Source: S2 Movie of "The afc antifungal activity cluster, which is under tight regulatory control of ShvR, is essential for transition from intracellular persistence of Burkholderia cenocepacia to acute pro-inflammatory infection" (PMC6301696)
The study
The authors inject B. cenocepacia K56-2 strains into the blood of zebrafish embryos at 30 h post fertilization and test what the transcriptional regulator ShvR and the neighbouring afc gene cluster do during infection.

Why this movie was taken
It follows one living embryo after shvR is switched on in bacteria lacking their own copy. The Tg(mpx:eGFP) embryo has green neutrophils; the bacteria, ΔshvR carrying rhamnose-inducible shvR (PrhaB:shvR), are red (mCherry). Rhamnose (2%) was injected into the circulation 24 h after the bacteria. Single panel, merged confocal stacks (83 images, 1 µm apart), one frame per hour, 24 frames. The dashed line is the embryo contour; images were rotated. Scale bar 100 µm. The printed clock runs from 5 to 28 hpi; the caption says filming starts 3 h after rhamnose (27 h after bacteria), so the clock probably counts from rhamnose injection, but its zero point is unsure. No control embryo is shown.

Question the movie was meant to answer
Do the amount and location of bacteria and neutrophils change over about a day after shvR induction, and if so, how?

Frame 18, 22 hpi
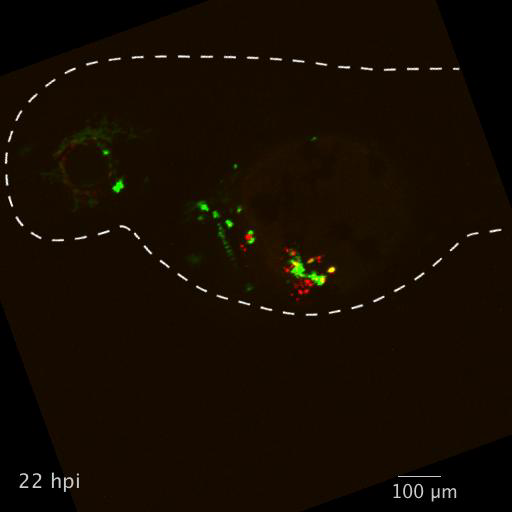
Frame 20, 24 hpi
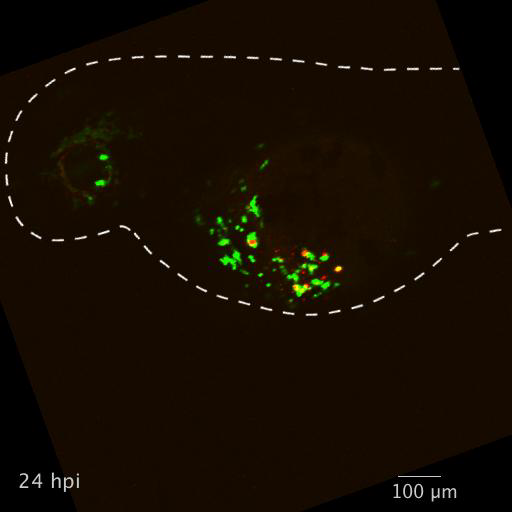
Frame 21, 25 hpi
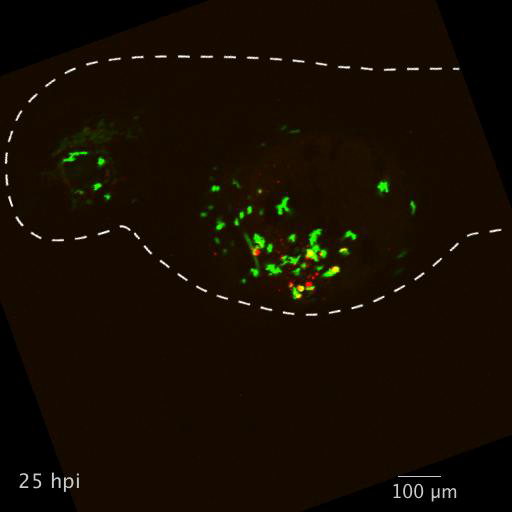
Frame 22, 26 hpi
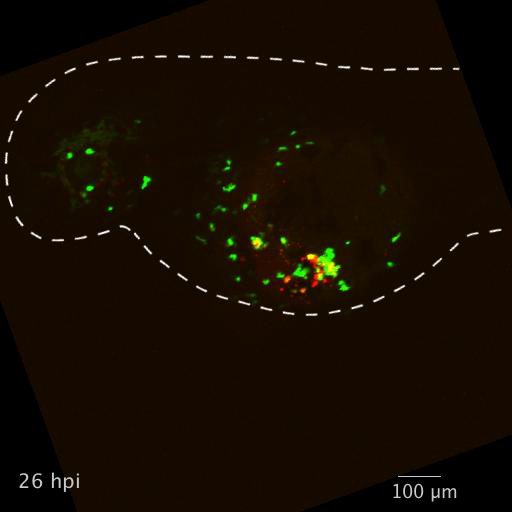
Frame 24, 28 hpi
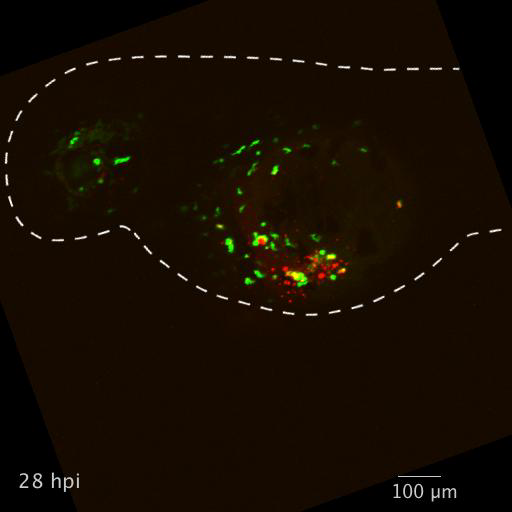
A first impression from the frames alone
Fine mCherry specks appear during a neutrophil lull and later form a bridge and an arc. Seen: very small mCherry specks appear between the two sites at 21 hpi, when neutrophil signal is low, and by 26–28 hpi extend up the anterior yolk border. They are much smaller than the phagocyte-sized bodies. Inference: they may be single bacteria or small groups shed into blood or interstitial space, possibly following a vein or the pericardial boundary. This could be an early visible stage of dissemination outside cells. Debris of killed bacteria or out-of-focus light could look similar.

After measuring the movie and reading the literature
Few fine red specks beside a spreading infection
In one fish embryo a handful of tiny red specks and a faint red haze appear late beside a spreading cluster of bacteria, which fits the escape from host cells already known for this infection, but the movie cannot show whether the specks are outside cells.

This movie cannot show whether the specks are outside cells: macrophages and vessels are unmarked, and no control embryo is supplied. My speck detector is also weak, recovering 4-8 of 10 bright synthetic spots and 0-3 of 10 dim ones.

The embryo carries a large cluster of red bacteria low on the yolk and a smaller one ahead of it. The first reader saw fine specks between them from 21 hpi, later an arc up the yolk border, and suspected loose bacteria.

Red ringing from compression surrounds bright neutrophils, so a simple count finds specks everywhere. Counting only sharp red peaks in clear areas, the bridge has at least one in 4 of 12 scorable frames of 2-14, in both frames 15 and 16, and in 6 of 6 scorable frames of 17-23. The counts are small: four at 21 hpi and seven at 26 hpi, never above two before frame 17. With the strictest mask only 2 of 5 scorable late frames keep any. So there is a modest late rise, not a dated first appearance.

The rise has a direction. Around the main cluster, frames 17-23 give 19 red peaks on the anterior side and none on the posterior. Frame 24 gives four on each side, and frames 10-14 give five on the posterior side only. Meanwhile the cluster loosens, although it looks compact again at 26 hpi. The arc is weak: seven red and six green peaks over the last four frames. A red haze does grow there and in the bridge while blank background stays fixed; yolk fluorescence may contribute.

The neutrophil lull does not explain the specks. The deeper lull at 18 hpi has none.

At 2.3 µm per pixel, free bacteria, small groups, bacteria in unseen macrophages and debris look alike. Local release from failing cells is the likeliest reading, about 50%, by inference from what is known. Bacteria in macrophages, or debris, is the main rival, about 30%.

The group has already described bacteria near infected cells, phagocyte death and return to the blood in wildtype infection. The source paper reports disseminated disease after induction, and Fig 5A shows fine red dots round a tail cluster 44 h after rhamnose, though the PBS embryo has small red bodies too. What is left as new is an approximate hour and place in one of five filmed embryos, and neither is firm. The other movie cannot test it.

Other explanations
1) Bacteria inside unlabelled macrophages, or debris of dead phagocytes, about 30%. For: macrophages are invisible here; mutant-infected macrophages often hold 1-10 bacteria; earlier paper shows phagocyte debris and bacteria moved by neutrophils. No measurement here separates this from free bacteria.
2) Colour ringing, display scaling and haze as the main source, about 12%. For: poor detector recovery, mostly weak red excess, 7 of 11 strict peaks in frame 17 of unresolved colour, arc peaks as often green as red. Against: 13 sharp peaks in frame 17 against 0-3 before frame 15, and a few clearly red ones (excess 43 and 70).
3) A few moving objects drawn repeatedly in an 83-plane stack, about 8% as main cause. For: dotted neutrophil trails in frames 1-2 and 18. Untested for red.
4) Yolk autofluorescence or scattered light: probably part of the haze.
5) A link to the neutrophil lull: not supported, 1 of 2 deep-lull frames.

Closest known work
Nearest: PMC5501683 (passages opened), same group, wildtype K56-2: individual bacteria near infected cells, possible release linked to neutrophil degranulation, phagocyte death, later re-entry to circulation. Same process; differs in strain and in not describing this site.
PMC6301696 (source, opened): same movie; reports induced spread, not the specks.
PMC5657826 (passages opened): cycles of intracellular growth, local spread, then blood.
PMC2849400: could not be opened; known only through the citation in a check.
Left as new: only the approximate hour and the yolk-border place in one embryo, neither firmly shown. Searches in checks gave nothing closer.

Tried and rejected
Plain R-G threshold: 11-61 small blobs outside dense green in every frame, from ringing. Common-pixel comparison: frame 16 had as many strong pixels as 17 (23 against 19), probably the edge of the main cluster, so it did not separate them. A check detector looked sensitive but tested colour loosely; the a check detector, re-tested, is not sensitive. First report's claims dropped: that earlier zeros are meaningful, that the focus break-up was already measured, that neutrophils gather only after the specks (they are on the cluster from frame 3-4), and that Fig 5A shows small dots at +24 h. No identical consecutive frames; blank background stable. S1 Movie is no control.

